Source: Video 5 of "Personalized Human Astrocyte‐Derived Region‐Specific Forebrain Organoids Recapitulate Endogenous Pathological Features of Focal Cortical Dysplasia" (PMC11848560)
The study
The authors reprogram astrocytes from surgically removed brain tissue of patients into induced pluripotent stem cells, grow these into dorsal or ventral forebrain organoids, and compare their cell types, gene expression and activity with control organoids.

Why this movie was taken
It extends the functional examination to additional patients with focal epilepsy. It is matched to a dorsal forebrain organoid from patient 6 (DFO-P6) at about week 13. Green is most likely Fluo-4 AM, a calcium dye that brightens when calcium rises, used for the paper's other organoid calcium imaging on a confocal microscope. There is one panel. White arrows were added by the authors; what they point to is not stated. No clock or scale bar is visible in the frames supplied. The general method gives one frame every 3 s, but it is unsure whether that applies here.

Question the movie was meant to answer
Do the calcium signal and the shape or position of the tissue change over time in this organoid, and if so where and with what pattern?

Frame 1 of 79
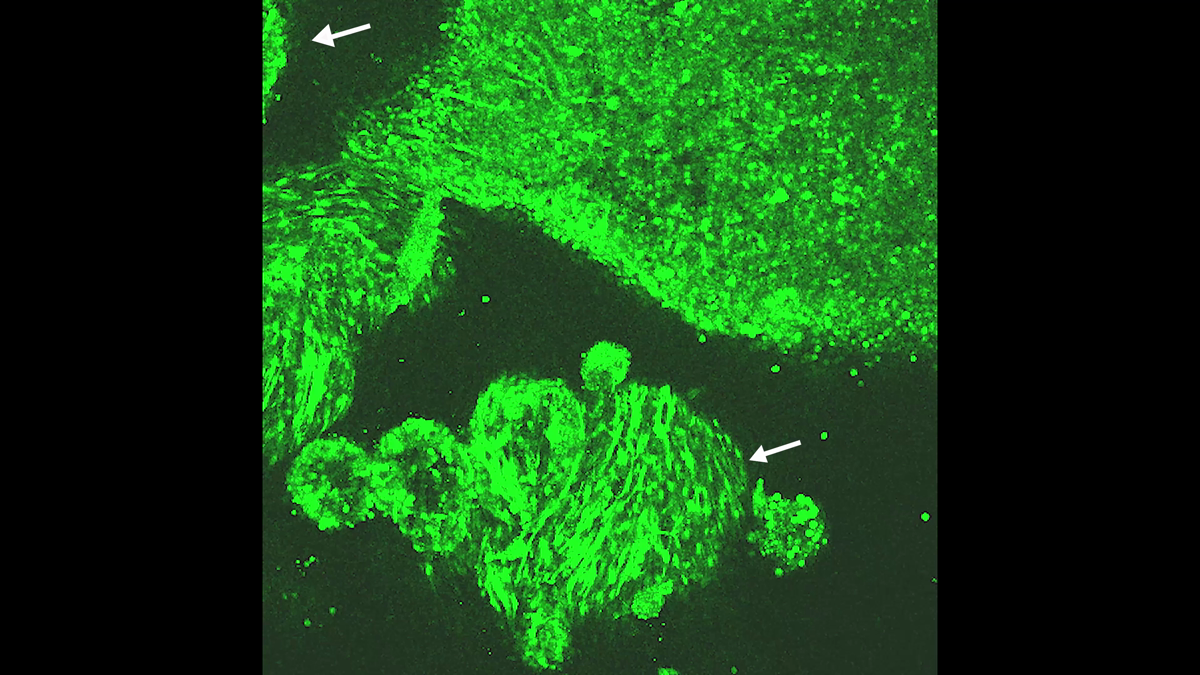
This is living tissue from a roughly 13-week dorsal forebrain organoid, grown from a patient's reprogrammed astrocytes. Such organoids normally contain progenitors, glutamatergic neurons and, increasingly with age, astrocytes. Fluo-4, the probable dye, is trapped inside living cells by their esterases and brightens when calcium enters through voltage-gated channels or receptors, or leaves the endoplasmic reticulum. Neurons typically give brief, sometimes synchronized transients, whereas glia and progenitors give slower ones. In contractile cells, calcium also drives actomyosin, so the recording can test whether calcium changes accompany tissue movement.

The organoid is not uniform. Its main body is densely packed with small rounded cells and brightest along its margin, where dye access or cell density may be greatest. The neighbouring lobes are built differently: long, slender cells lie in parallel bundles, especially in the arrowed lobe, and smaller round buds cluster around it, some with dimmer centres. Aligned cells could be glial or neuronal fibres, or mesenchymal or muscle-like cells arising off-target; shape alone cannot decide. Parallel alignment would let contractile cells pull together, if that is what they are.

Most cells have retained dye, but one frame gives only a baseline: brightness mixes calcium with loading, and neither activity nor movement can yet be judged.

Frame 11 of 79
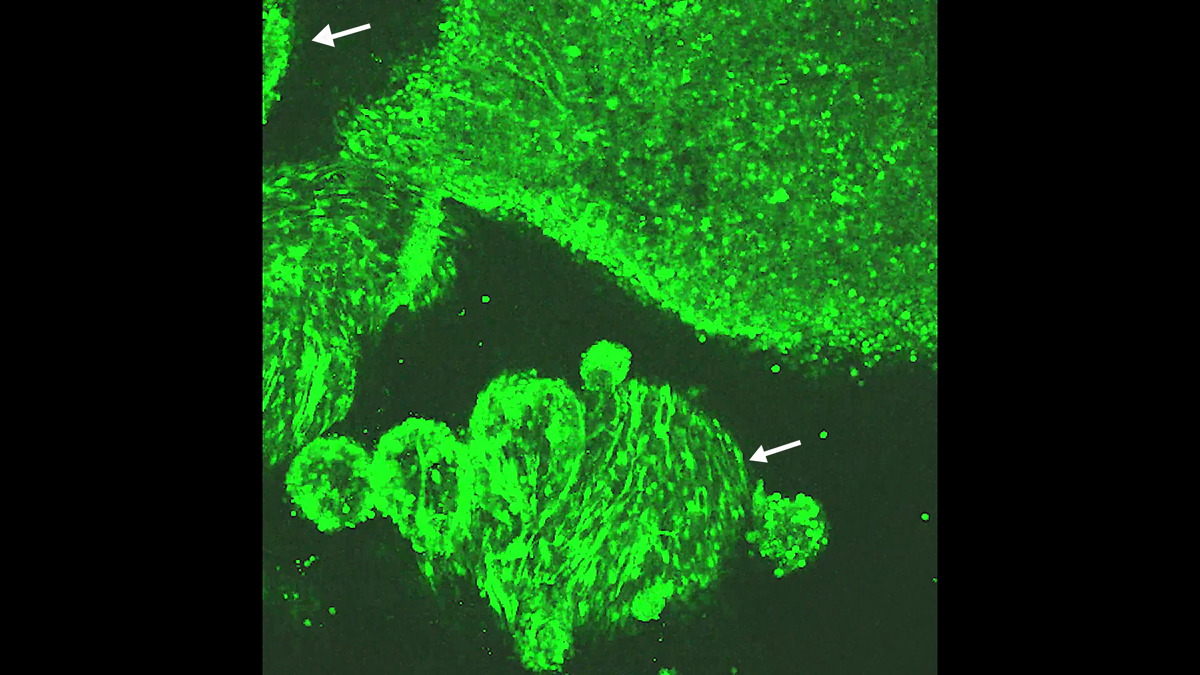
The bud beside the arrowed lobe fires two calcium flashes, and the tissue does not move with them. At frame 5 its long central strand and many cells around its rim brighten together, with displayed Fluo-4 signal in the core up by about 45%, and the next frame is back at baseline. At frames 10–11 the same strand and rim cells light again. The bright cells already lying in the core keep their places, and the bud's outline does not shift, so these are calcium rises in fixed cells and not cells swinging into view. Such unison suggests coupling, perhaps through gap junctions or a shared input. The slender shape could be glial, progenitor, mesenchymal or muscle-like.

The main body is active too, but cell by cell: single small cells flicker for one to three frames at different times, probably neurons or glia, with no synchronized flash across it.

The arrowed lobe's shoulder stays in register throughout. Slow change is elsewhere: the isolated edge at the other arrow and the main body's margin creep outward, while the main body's interior dims, probably from bleaching or a slight focus change.

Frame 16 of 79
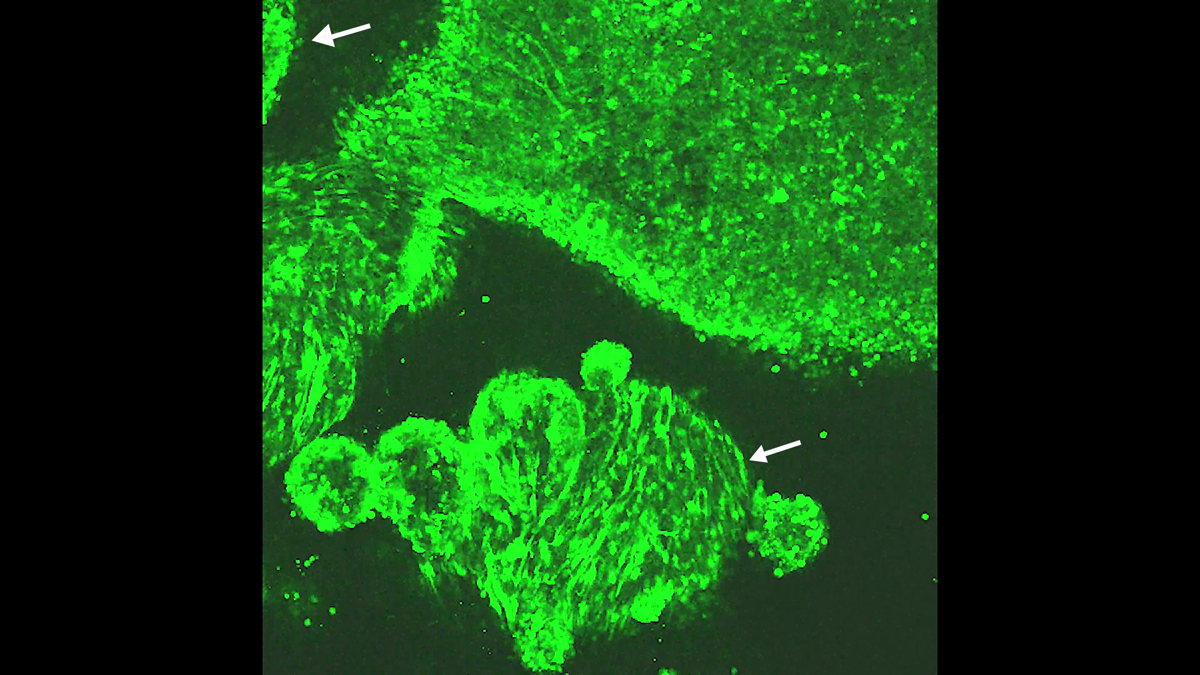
The bud beside the arrowed lobe returns to rest, and the tissue stays mechanically quiet. Its central strand and rim cells drop back to their earlier brightness by the very next frame and stay there, leaving the core looking hollow again. Because nothing shifted when they lit and nothing shifts now, this is the end of a calcium flash and not elastic recoil. In cells, such a fall would come from pumps clearing calcium out of the cytosol.

Activity continues in scattered single cells. One cell in the rounded part of the lobe flashes for one frame, rests, then flashes again, and several small cells in the main body brighten for a frame or two out of step with each other. Independent, brief, repeated rises like these fit neurons or uncoupled glia better than a tissue-wide wave.

The isolated edge at the other arrow keeps creeping outward, and the main body's margin spreads a little, while the lobe's strands and the small bud on top hold their places. Slow spreading of several separate edges could be tissue settling or a gradually shifting optical section.

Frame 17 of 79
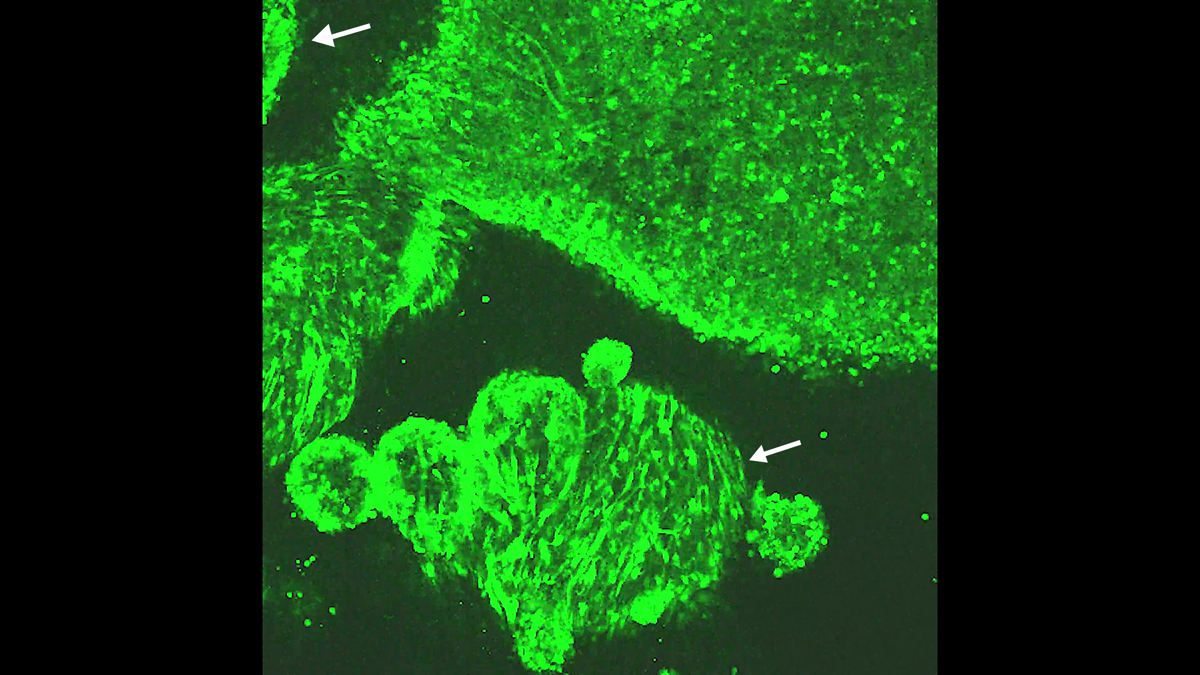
The first real movement of the organoid happens here, within one frame. The aligned strands of the arrowed lobe and the small bud on top jump toward the main body, by roughly 1–2% of the lobe's width. At the same moment the main body's margin and the bridge jump toward the lobe, so the gap narrows from both sides, and the lobe's arrowed rim deforms. The lower lobe, the outermost bud and the main body's interior hardly move. Free cells in the gap stay put and equally bright, which argues against stage drift or a sudden focus jump.

Facing tissues moving in opposite directions fits a pull through tissue connecting them, perhaps partly outside this plane, as a twitch of contractile cells would give. A brief tilt or outside jolt of the loosely attached parts remains possible.

The neighbouring bud flashes a third time in this same frame, about six frames after the previous flash. Calcium and movement coincide here, but that bud is not where the tissue moves, and the shifted strands show no common brightening. A causal link is therefore only a guess.

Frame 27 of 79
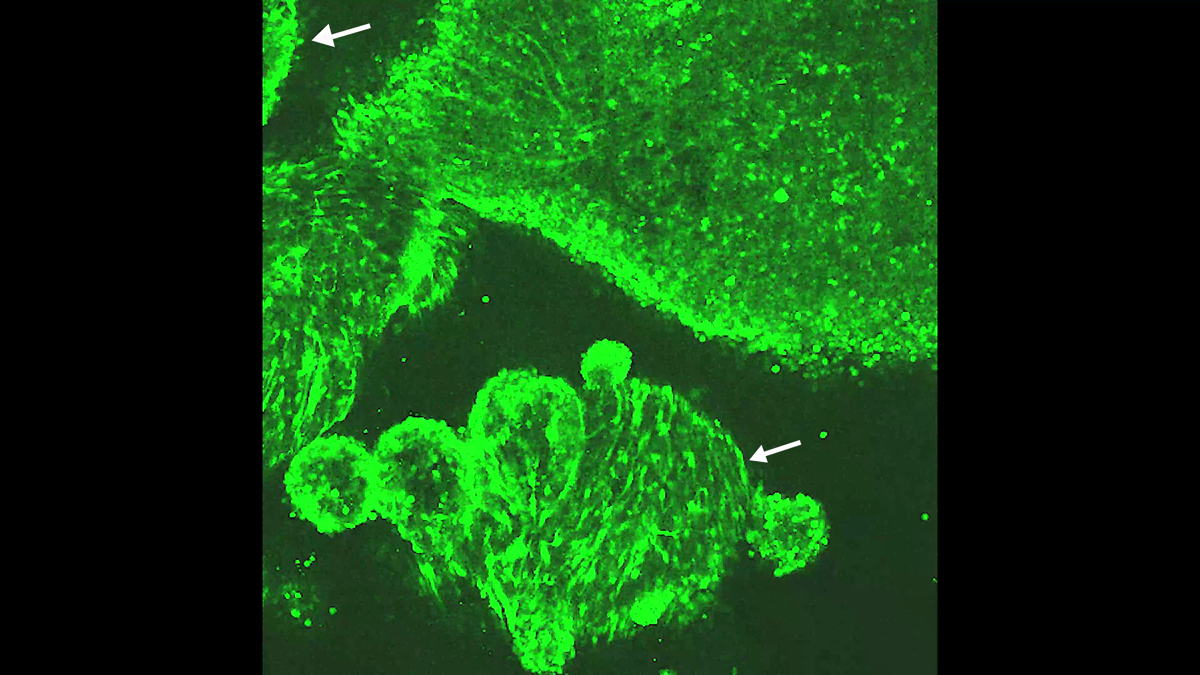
The displaced tissue springs back, so the movement was a twitch-like deformation and not growth. About a third of the recoil is already complete one frame later in the lobe's shoulder, and more than half in the small bud on top. By frame 21 the shoulder has lost roughly 60% of its shift, and the main body's margin and the bridge about 70%. After that they level off, with a small offset remaining. A fast shift followed by slowing recovery fits contractile cells letting go and viscoelastic tissue easing back, though recovery from an outside jolt would look similar.

The neighbouring bud's flash is over by the first frame of this stretch and does not recur, so its run of three flashes at about six-frame spacing has stopped. Small independent flashes go on: single cells in the main body, in the rounded part of the lobe and among the slender cells below it brighten for one to three frames and fade.

The cores of the buds and the main body's interior dim gradually while rims stay bright, probably through bleaching or slow drift of the optical section. No calcium wave crosses the main body.

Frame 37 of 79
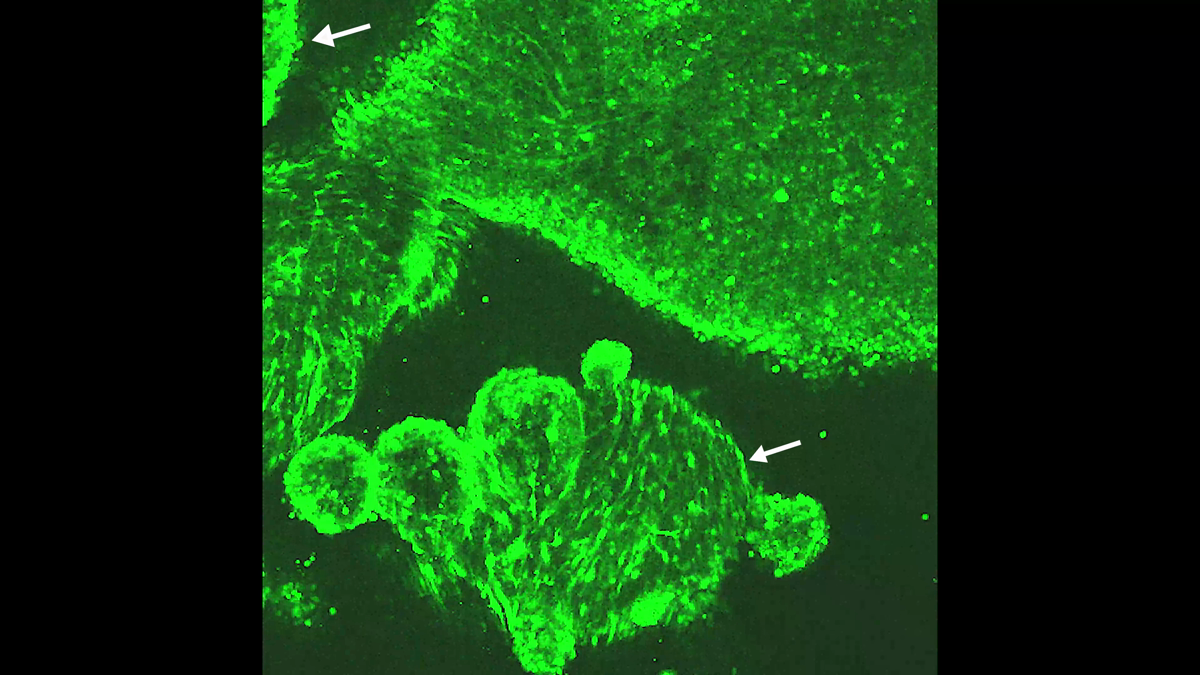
The isolated edge at the second arrow switches on at the end of this stretch. At frame 37 a broad patch of its cells brightens within one frame, by up to about 20% in its upper part, while its outline barely shifts. A rise in many adjoining cells at once, without movement to bring new cells into view, is best read as a local calcium event. Coupled glia, progenitors or muscle-like cells could each produce it. A single cell deep in the main body rises in the same frame, which may be chance.

Before that, the active units are single cells. One cell in the main body that had flashed repeatedly earlier flashes again, another repeats after six frames, and cells in the rounded part of the lobe blink for one frame at a time. They are not synchronized, and the bud beside the lobe stays silent.

No second twitch occurs: the lobe, its buds, the bridge and the main body's margin stay in register. The main body's interior fades further while the loose cluster below the buds brightens. Opposite slow trends in separate tissues fit a shifting optical section with bleaching better than a shared fall in calcium.

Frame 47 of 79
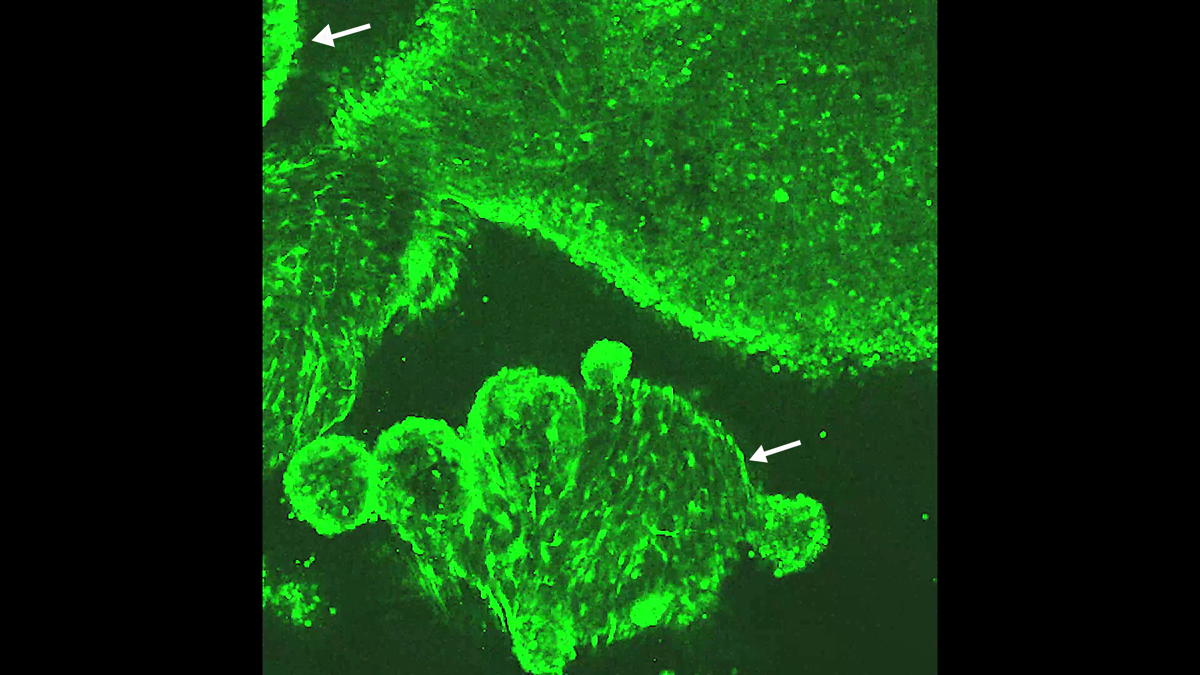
The isolated edge at the second arrow fires again, more strongly, at the end of this stretch. Its first rise has faded by about frame 41; then at frame 47 a larger patch of the same cells brightens within one frame, and the main body's margin facing it brightens faintly too, suggesting the signal may reach neighbouring tissue. The outline holds, so this repeated brightening is probably a calcium event in place, ten frames after the first. Two events do not make a rhythm.

In the main body, the single cell that rose with the edge stays bright for four frames and then falls. Other cells flash separately for one or two frames, and one slender cell near the base of the lobe's rounded part repeats a flash it gave earlier. Brief spikes and longer plateaus side by side suggest more than one cell type, or one type in different states.

The organoid makes no second twitch: the arrowed lobe, its buds and the bridge stay where they were. The calcium rise at the edge therefore comes without visible contraction. The slow dimming of the main body and brightening of the loose cluster below the buds continue, which again fits bleaching and focal drift.

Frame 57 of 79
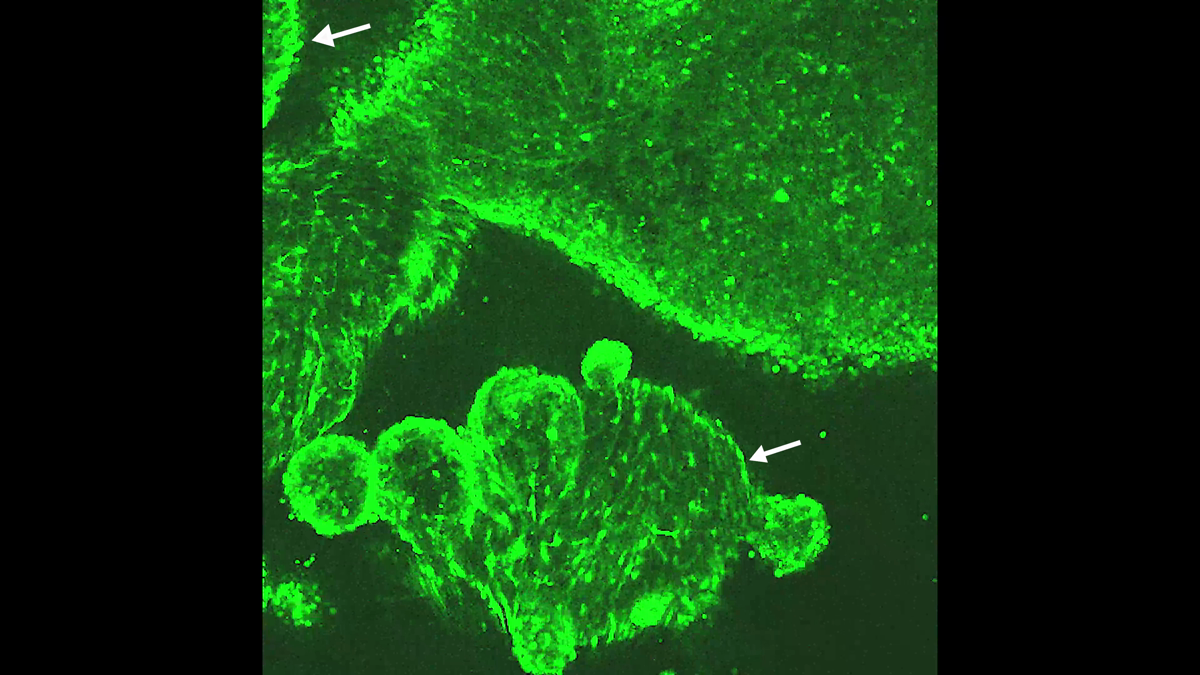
The isolated edge at the second arrow relaxes: its calcium signal falls over about four to six frames to the level before its second rise, and no third one follows. A one-frame rise with a decay several times longer is typical of store release or calcium entry followed by slow clearance, and it is slower than the one- or two-frame flashes of the bud beside the lobe. In brain slices, Fluo-4 AM loads glia preferentially and shows their large, slow transients most easily [PMC11727817], so a glial source is plausible but not shown.

Scattered activity goes on. A small group of cells just inside the main body's margin brightens together for two frames, single cells elsewhere in the main body and buds flash briefly, and one in the rounded part of the lobe repeats its blink. None of this spreads across the main body.

The organoid remains mechanically quiet, and the slender cells of the lobe keep the same places, neither shortening nor rearranging. They and the main body's interior dim slowly while the loose cluster below the buds brightens, again most likely bleaching plus slow focal shift.

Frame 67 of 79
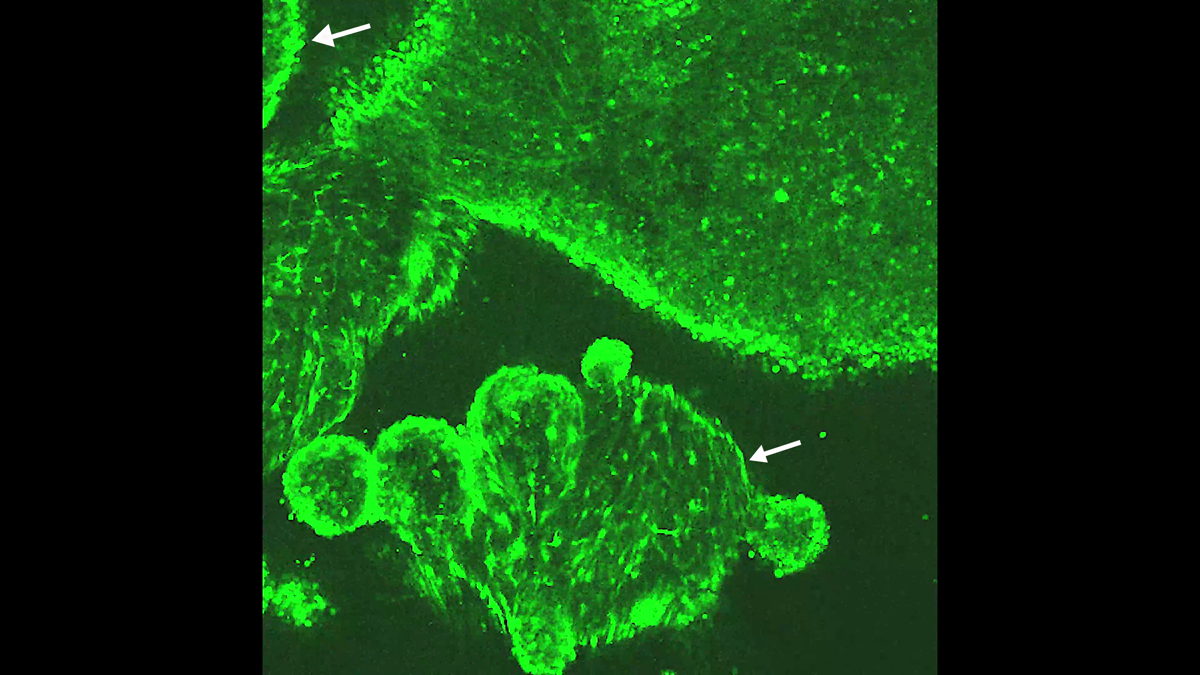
The organoid twitches a second time, at frame 60, in nearly the same pattern as before. The small bud and the lobe's strands jump toward the main body, the arrowed rim pulls inward and its slender cells fan apart, and the main body's margin and the bridge jump toward the lobe. About half to two thirds of the shift at the margin and bridge is undone one frame later, with a small offset left in the lobe. One free cell beside the lobe is nudged and returns while a farther one stays still, which argues against stage drift. A repeat with the same geometry, 43 frames after the first, favours a shared mechanical cause such as contraction, but a repeated outside jolt could do the same. The bud beside the lobe did not flash this time, so its calcium flash is not needed for the movement.

Five frames later calcium rises without movement. At frame 65 strands along the inner flank of the lobe's rounded part (displayed signal up by nearly half) and a patch in the lower part of the neighbouring bud brighten in the same frame, and both are fading by frame 67. Two separated groups starting together may share an input or a coupled network.

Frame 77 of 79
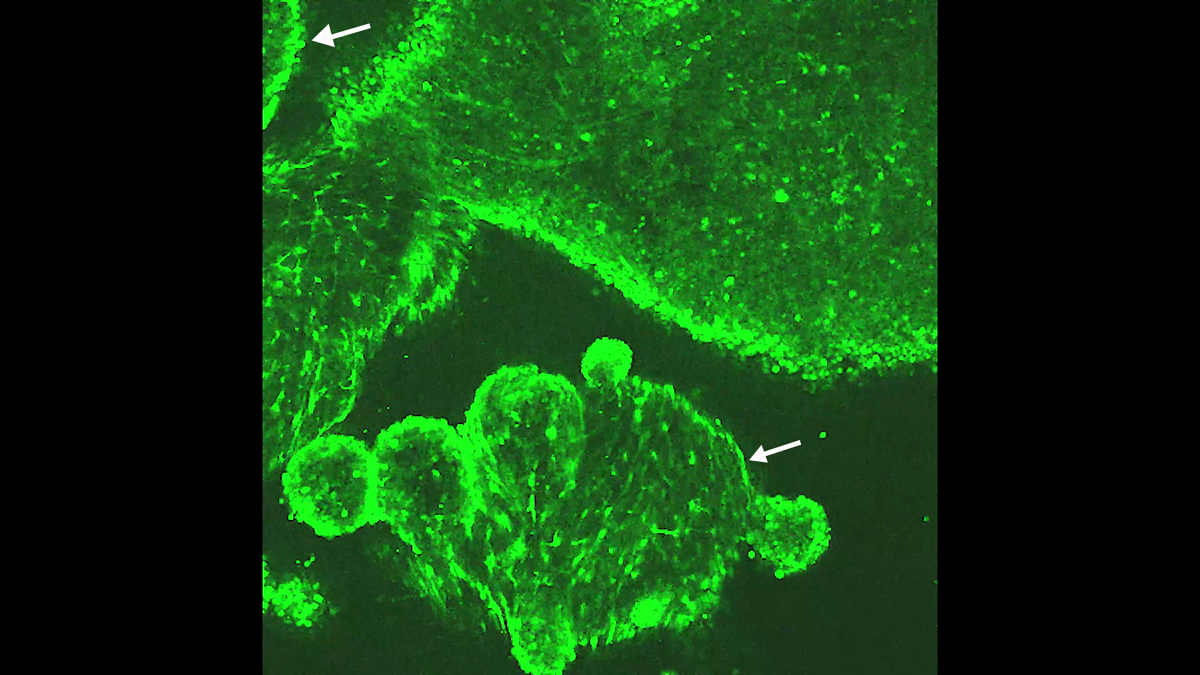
The two regions that lit together finish their slow calcium decline. The flank strands of the lobe's rounded part and the patch in the lower bud fall back toward baseline by about frame 74, so the emptying of the bud's lower core is largely signal fading in cells that remain there and not cell loss. This decay of some ten frames is much longer than the bud's early one- or two-frame flashes, so different cells, or a different calcium source, are probably involved. If frames are 3 s apart it lasts about half a minute, close to the 25 s mean width of astrocyte calcium spikes in rat cortex [PMC387267], though that does not identify the cells.

Other activity is sparse. An elongated cell between the bud and the lobe brightens briefly. In the last frame, long curved processes in the main body near the bridge brighten abruptly by about 13%, in place. That is too sudden for focal drift and is probably a calcium rise running along fibres.

The arrowed lobe and the main body's margin make no further twitch. The tissue otherwise dims slowly, as with bleaching, and no wave or synchronized flash crosses the main body.

